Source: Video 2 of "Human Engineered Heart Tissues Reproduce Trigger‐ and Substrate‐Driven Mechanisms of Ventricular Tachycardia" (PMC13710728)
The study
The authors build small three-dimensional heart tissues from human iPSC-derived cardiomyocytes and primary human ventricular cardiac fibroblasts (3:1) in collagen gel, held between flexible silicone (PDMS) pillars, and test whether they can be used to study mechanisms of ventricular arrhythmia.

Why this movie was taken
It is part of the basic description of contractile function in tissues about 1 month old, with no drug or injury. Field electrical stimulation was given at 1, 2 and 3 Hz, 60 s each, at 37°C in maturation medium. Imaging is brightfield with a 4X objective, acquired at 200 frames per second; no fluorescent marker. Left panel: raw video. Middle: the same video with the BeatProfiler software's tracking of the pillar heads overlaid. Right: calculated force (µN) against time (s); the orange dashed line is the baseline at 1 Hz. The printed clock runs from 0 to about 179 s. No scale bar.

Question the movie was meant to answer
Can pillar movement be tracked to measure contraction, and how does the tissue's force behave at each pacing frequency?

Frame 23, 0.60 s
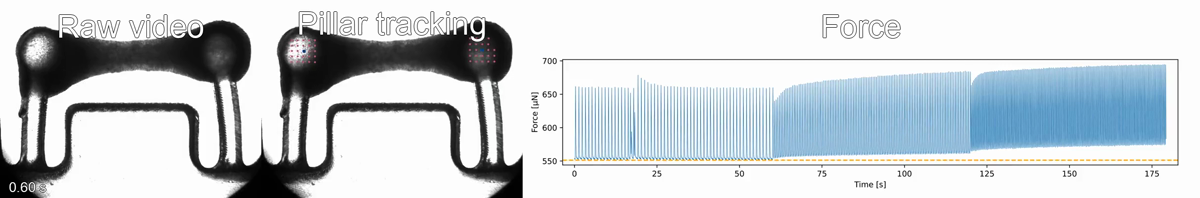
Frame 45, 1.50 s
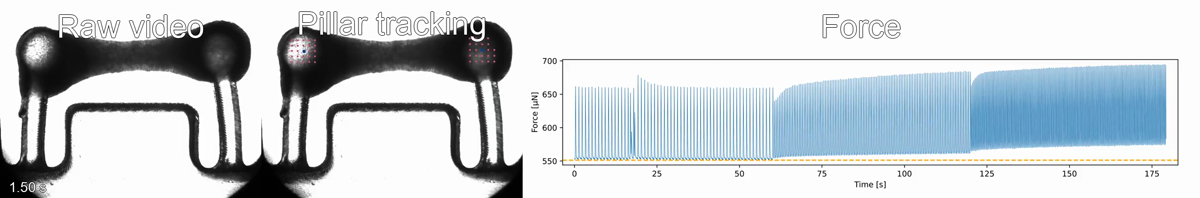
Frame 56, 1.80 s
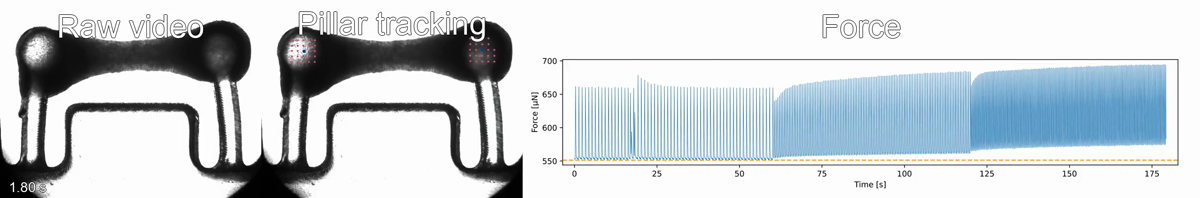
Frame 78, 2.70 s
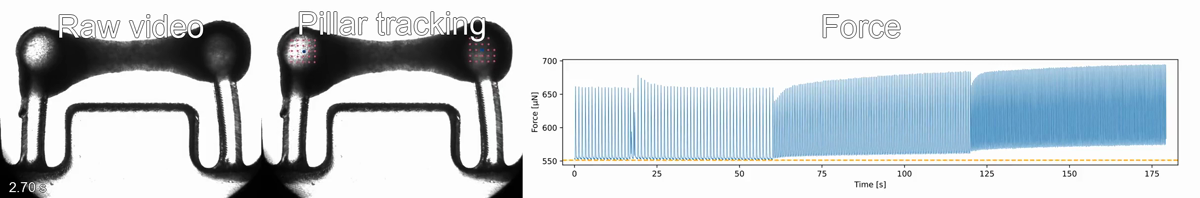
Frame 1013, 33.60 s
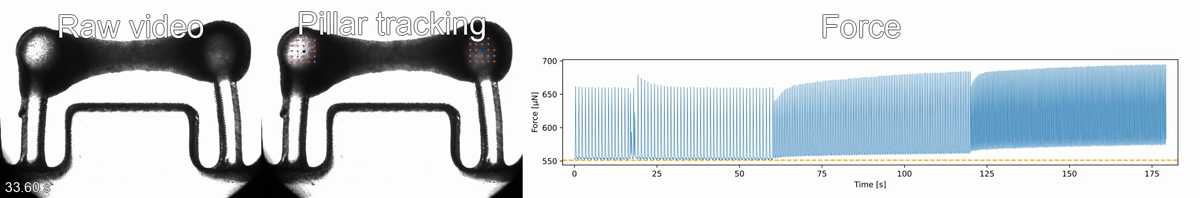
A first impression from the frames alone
Two premature beats with nearly the same coupling interval in an undrugged, uninjured tissue. Seen: the force trace shows two extra beats near 17.0 and 18.0 s, each about a quarter of a second before an expected pulse, so about 0.75 s after the previous one. The strip is shortened at both 18.0 and 18.3 s while the base stays still, so this is real contraction. The pair stands alone: no similar event is visible in the rest of the trace. Inference: similar coupling to the paced rhythm looks like a short bigeminal run, as expected if the preceding beat triggers the extra one (afterdepolarisation or local re-entry). A free pacemaker running near 1 Hz or a stray stimulus would look much the same. Spontaneous ectopy in a control tissue matters for an arrhythmia model, because it sets the background event rate.

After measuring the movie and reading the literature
Two early beats interrupt a paced heart tissue
One lab-grown human heart strip paced once per second gave two extra early beats near 17 and 18 s; both paced beats right after them were weak and the next one was about a fifth stronger, but the movie cannot say whether the tissue or a stray electrical pulse started them.

What started these beats cannot be tested here: there is no stimulus log, no voltage or calcium recording of this event, and no other force movie. What follows concerns two beats, in one episode, in one tissue.

The first reader was right that two early beats interrupt the 1 Hz rhythm. I measured the distance between the tissue's outer edges in every decoded frame. The silicone base did not move (0.006 px), and folding the frames on a 0.9966 s period rebuilt the normal beat to about 0.03 px. Against that template the tissue was shortened at 17.1 and 18.0 s, when it should have been resting, and less shortened than normal at 17.4 and 18.3 s. The plot, read on its own axis, gives early peaks near 16.97 and 17.91 s, each followed by a small beat at the paced time. I found no second episode, though the search is weaker at 2-3 Hz.

The early beats came about 0.70 and 0.64 s after the preceding paced beats, at nearly full strength (97 and 106 of 107 µN). Both following paced beats, 0.29 and 0.37 s later, were weak (41 and 70 µN). The next paced beat rose 18.6 µN above normal, an excess that faded by about 0.77 per beat. I read this as mechanical restitution and post-extrasystolic potentiation, as in a canine-calibrated model. One detail does not fit interval alone: the early beat with the shorter coupling was the stronger, so carry-over from the first pair must be assumed.

The proposed trigger mechanism is unproven. The couplings differ by about 0.06 s, and two intervals cannot establish fixed coupling. A steady pacemaker is unlikely because its neighbouring beats are absent. The unbroken pacing grid excludes a stimulator reset but not two added pulses. The shape test was mixed: one early frame looked unusual and the other did not, and a second analysis placed both within normal spread. I put an intrinsic source at about 60% and stray stimuli at about 30%.

Two of two control movies opened are regular, but total only about 10 s.

The paper's video plots the event without comment. Its text gives failure below 5% at 1 Hz and control deviations below 5%. Two extra beats among about 60, 3.3%, is of that size, if the measures are comparable. Force analysis used the last 15 s plus padding, so this episode lies outside it. Supplementary Figure 7 shows one of six controls with brief fast intervals. The main figures could not be opened.

The finding is real but modest: one example of acknowledged low-rate irregularity with a textbook-like force response.

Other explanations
(1) Stray or manual extra stimuli: about 30%; not excluded by anything measured. Edge asymmetry: at 17.1 s it was off the 1 Hz relaxation branch (-0.002 px against 0.106, z -4.2), at 18.0 s it was not (z -1.9); some 2-3 Hz paced frames reach similar values. A whole-image component analysis put both frames inside the normal spread. Inconclusive either way.
(2) Steady protected pacemaker near 0.94 s: about 5%. It predicts beats near 16.0 and 18.9 s; frames at 15.9 and 18.9 s are at rest. A transient pacemaker falls under the leading explanation.
(3) Tracking, plot, splice or clock artefact: under 5%. Raw panel and plot agree (though the plot is computed from the same recording), the base is still, and the potentiation decays smoothly.
(4) Re-entry or afterdepolarisation specifically: cannot be separated. An EAD is disfavoured because the tissue had mechanically relaxed at 16.8 and 17.7 s (inference; force is not voltage).

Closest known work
Nearest: PMC13710728 (source, opened): same tissue type and platform, deviations below 5% in controls; does not describe this pair, its coupling or its potentiation.
PMC13526725 (opened, passages): model calibrated on canine data; earlier premature beats are weaker and the next beat is potentiated through calcium handling. Same force-interval pattern; differs in being a simulated whole heart.
PMC4160570 (opened, passages): rat engineered heart tissue, irregular beating and aftercontractions under drugs; differs in species and cause.
PMC10255768 (opened, passages): calcium-dependent spontaneous beating in hiPSC cardiomyocytes and engineered tissue; makes an intrinsic source plausible; not premature beats during pacing.
PMC13402417 (opened, passages): milliPillar/BeatProfiler; tissues not capturing at 1 Hz were excluded; no ectopic beats in the passages found.
PMC8828044, PMC5072719: search results only.
Left as new: the timing and strengths of one episode in one human tissue. My searches (8) found no report of post-extrasystolic potentiation in such tissue, but they match titles and abstracts only.

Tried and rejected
Left-right edge asymmetry and whole-image components to locate a focal origin: inconclusive. Fixed-period parasystole: predicted neighbours absent. A diastolic voltage rise at the right head at about 2.8-3.0 s in Video S3 (0.02 to 0.23 of scale): no calcium rise and no spread to the left, so possibly an imaging or normalisation effect; not used. Closely spaced beats near 17-18 s in the low K/Mg trace of Fig S7: different rig and solution, treated as coincidence but not excluded as a shared cause. Trace-fit check: errors 0-0.02 s for normal beats 14, 15, 21 and 22; beats 13 and 23 failed (0.12 s, the search limit), which I attribute to the truncated render window. Peak heights read at paced times 17 and 18 in a check (651.7, 659.1) are those of the overlapping early beats, so a check was used for the weak beats.

